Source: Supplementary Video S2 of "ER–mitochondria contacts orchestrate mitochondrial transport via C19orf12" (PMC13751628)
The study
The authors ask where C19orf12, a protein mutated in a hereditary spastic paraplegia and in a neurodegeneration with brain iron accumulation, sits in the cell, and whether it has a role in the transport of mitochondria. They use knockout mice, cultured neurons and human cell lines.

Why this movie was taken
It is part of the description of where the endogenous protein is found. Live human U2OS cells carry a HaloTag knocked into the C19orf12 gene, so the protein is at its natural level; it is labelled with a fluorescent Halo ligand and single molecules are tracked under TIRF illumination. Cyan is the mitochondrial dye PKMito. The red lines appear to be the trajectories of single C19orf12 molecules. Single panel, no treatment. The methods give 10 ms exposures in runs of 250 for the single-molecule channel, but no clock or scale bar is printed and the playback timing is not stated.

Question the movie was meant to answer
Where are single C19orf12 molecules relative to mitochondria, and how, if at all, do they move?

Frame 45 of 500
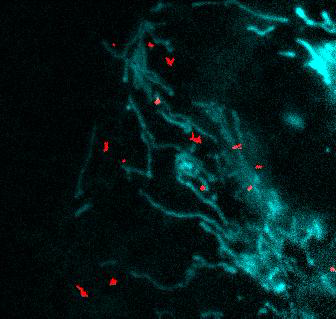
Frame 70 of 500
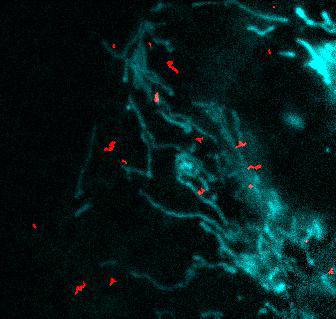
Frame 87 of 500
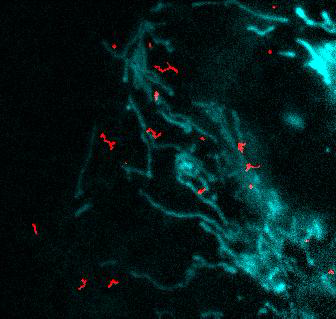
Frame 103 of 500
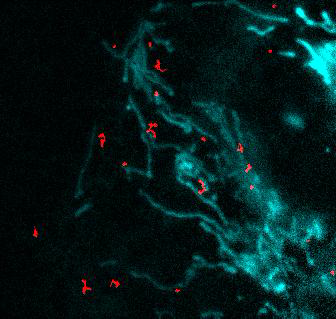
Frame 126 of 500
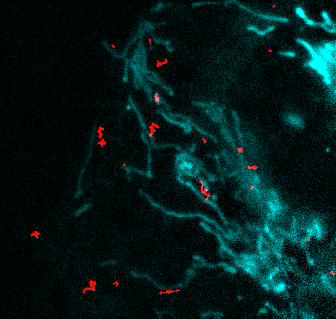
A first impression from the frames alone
A second far-travelling C19orf12 molecule advances inward, opposite to the wavy-tubule molecule and about as far. Seen: the trail near the cell edge at 29-126 shifts inward by 141-186, reaches the tip of the short marginal mitochondrion, passes along it at 243-272 and settles inward of it by 286-314. The sampled positions show few net backward steps, and the total is roughly as long as the outward advance of the wavy-tubule molecule. The notes describe the pieces but never total them. Inference: two long net advances in opposite directions in the same thin region argue against stage drift or one common flow. They would suit slow guided movement in both directions, passive riding on remodelling ER tubules, or the extreme tail of diffusion. It does not stop permanently at the mitochondrion it meets.

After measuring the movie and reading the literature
One C19orf12 molecule wanders far along the ER
One tracked C19orf12 molecule drifts inward past a small mitochondrion along what the companion movie shows as ER, and although it is one of the two farthest travellers in the cell, random diffusion explains its journey adequately.

Not available: raw localisations, live ER, microtubule or drug tests, and Fig. 4d itself. What follows concerns 1 molecule, with 1 comparison molecule, among 24 mobile tracks in 1 cell. Cause is inferred.

Seen: the trail is one continuous object from frame 18 to 337. The red line is a tail of about 28 frames, so the track ends near frame 309 and the later 'settling' is the tail draining. Rebuilt positions give a net shift of 53 pixels, from 46 to 81 pixels inside the cell edge; the wavy-tubule molecule moves 45 pixels outward, at 137 rather than 180 degrees. The inward path is uneven: nearly back at its start by frame 98, with 4 of 14 twenty-frame steps backward.

Video S1 shows the same cell and trails over an ER marker. There this molecule lies on a peripheral ER sheet and skirts the small mitochondrion along the sheet's rim. Only 2.3% of displaced copies of its path lie on ER as bright. That test does not carry over to all tracks: 4 of 24 pass, and the wavy molecule lies on dimmer ER than its displaced copies. The target is never inside the mitochondrial mask and does not slow nearby. The 'gap' where it ends is a gap between mitochondria, not in the ER.

Does the distance need guidance? Alone, a random walk of equal mobility goes as far in 5% of trials. Relative to mobility, the two molecules rank first and second of 24, and random sets match them with family P 0.07-0.30 and 0.10-0.23 across six analysis settings. Against diffusion: the second-largest raw distance is unusual (P 0.013-0.028), and one setting makes the whole set borderline (P 0.048). The test catches a 0.18 pixel-per-frame drift in only half of trials. So diffusion is adequate and most likely (about 77%), while a weak bias is not excluded (about 13%).

If 10 ms frames and 110 nm pixels apply (inference), this molecule diffuses at about 1 um2/s and its net rate is about 2 um/s, which suits membrane diffusion better than slow guided movement.

The reader was right that common drift is excluded and listed diffusion's tail as an option. The paper already says the molecules diffuse along ER, and VAPB tracking shows similar behaviour. What remains new is one measured track.

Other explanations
1. Weak directed bias added to diffusion (about 13%). For: the against-measurements above; direction-randomised blocks give P 0.036-0.074 (this track) and 0.0025-0.15 (wavy), uncorrected for picking extremes. Against: ratios ordinary after correction. Power: 97% for a 0.32 px/frame drift on a track of this length but only 54% for 0.18, which is the whole observed net rate (53 px in 291 frames); for the wavy track's length, 55% at 0.32. Not excluded.
2. Several molecules linked into one track (about 7%). For: about 292 frames is long, runs are of 250 exposures, linking settings not given, raw spots hidden. Against: no loss or visible jump; steps across frames 250/251 are no larger in 13 tracks (4.0 versus 4.9 px2).
3. Riding on remodelling ER tubules (about 3%). Against: broad sheet for this track, back-and-forth path, about 3 s if the clock holds. Not directly testable because the ER is a still.
4. Stage drift or one common flow: rejected; the 9 tracks with net above 18 px point in several directions.
5. Overlay artefact: explains the settling and apparent persistence, not the displacement.

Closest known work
Nearest: PMC13751628 (source, opened) already says these molecules diffuse along ER. Left as new: only the measured total for this track and the absence of slowing beside, not over, one mitochondrion.
PMC10830423 (passages opened): ER-anchored VAPB and a tail-anchor control tracked singly; the control explores the ER randomly, VAPB slows at mitochondrial contacts (median dwell 556 ms) and leaves. Same kind of motion; different protein, and no slowing here.
PMC11643642 (opened): modelling of active ER luminal flow, citing Holcman 2018 (not opened); luminal cargo rather than a membrane-associated protein.
PMC9421586 (opened): methods for ER single-particle tracks; not C19orf12.
PMC4470416 (opened): C19orf12 in mitochondria, ER and contact-site fractions; no single-molecule motion in passages read.

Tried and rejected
Common drift or flow: net vectors point several ways. Splice at 250/251: no extra step in 13 tracks. Merger with a neighbour: separate connected object. Slowing near the mitochondrion: none. The proposed step shuffle cannot work as written, because reordering leaves the net vector unchanged; direction-randomised blocks and Brownian nulls were used. MSD exponent 1.29 looked directed, but 10% of random walks reach it. Claim that tracks in general follow bright ER: not supported by my test (4 of 24), so restricted to this track. The mobile-track cutoff was my choice after seeing data, so it was varied (19-31 tracks). One simulation run returned nothing.

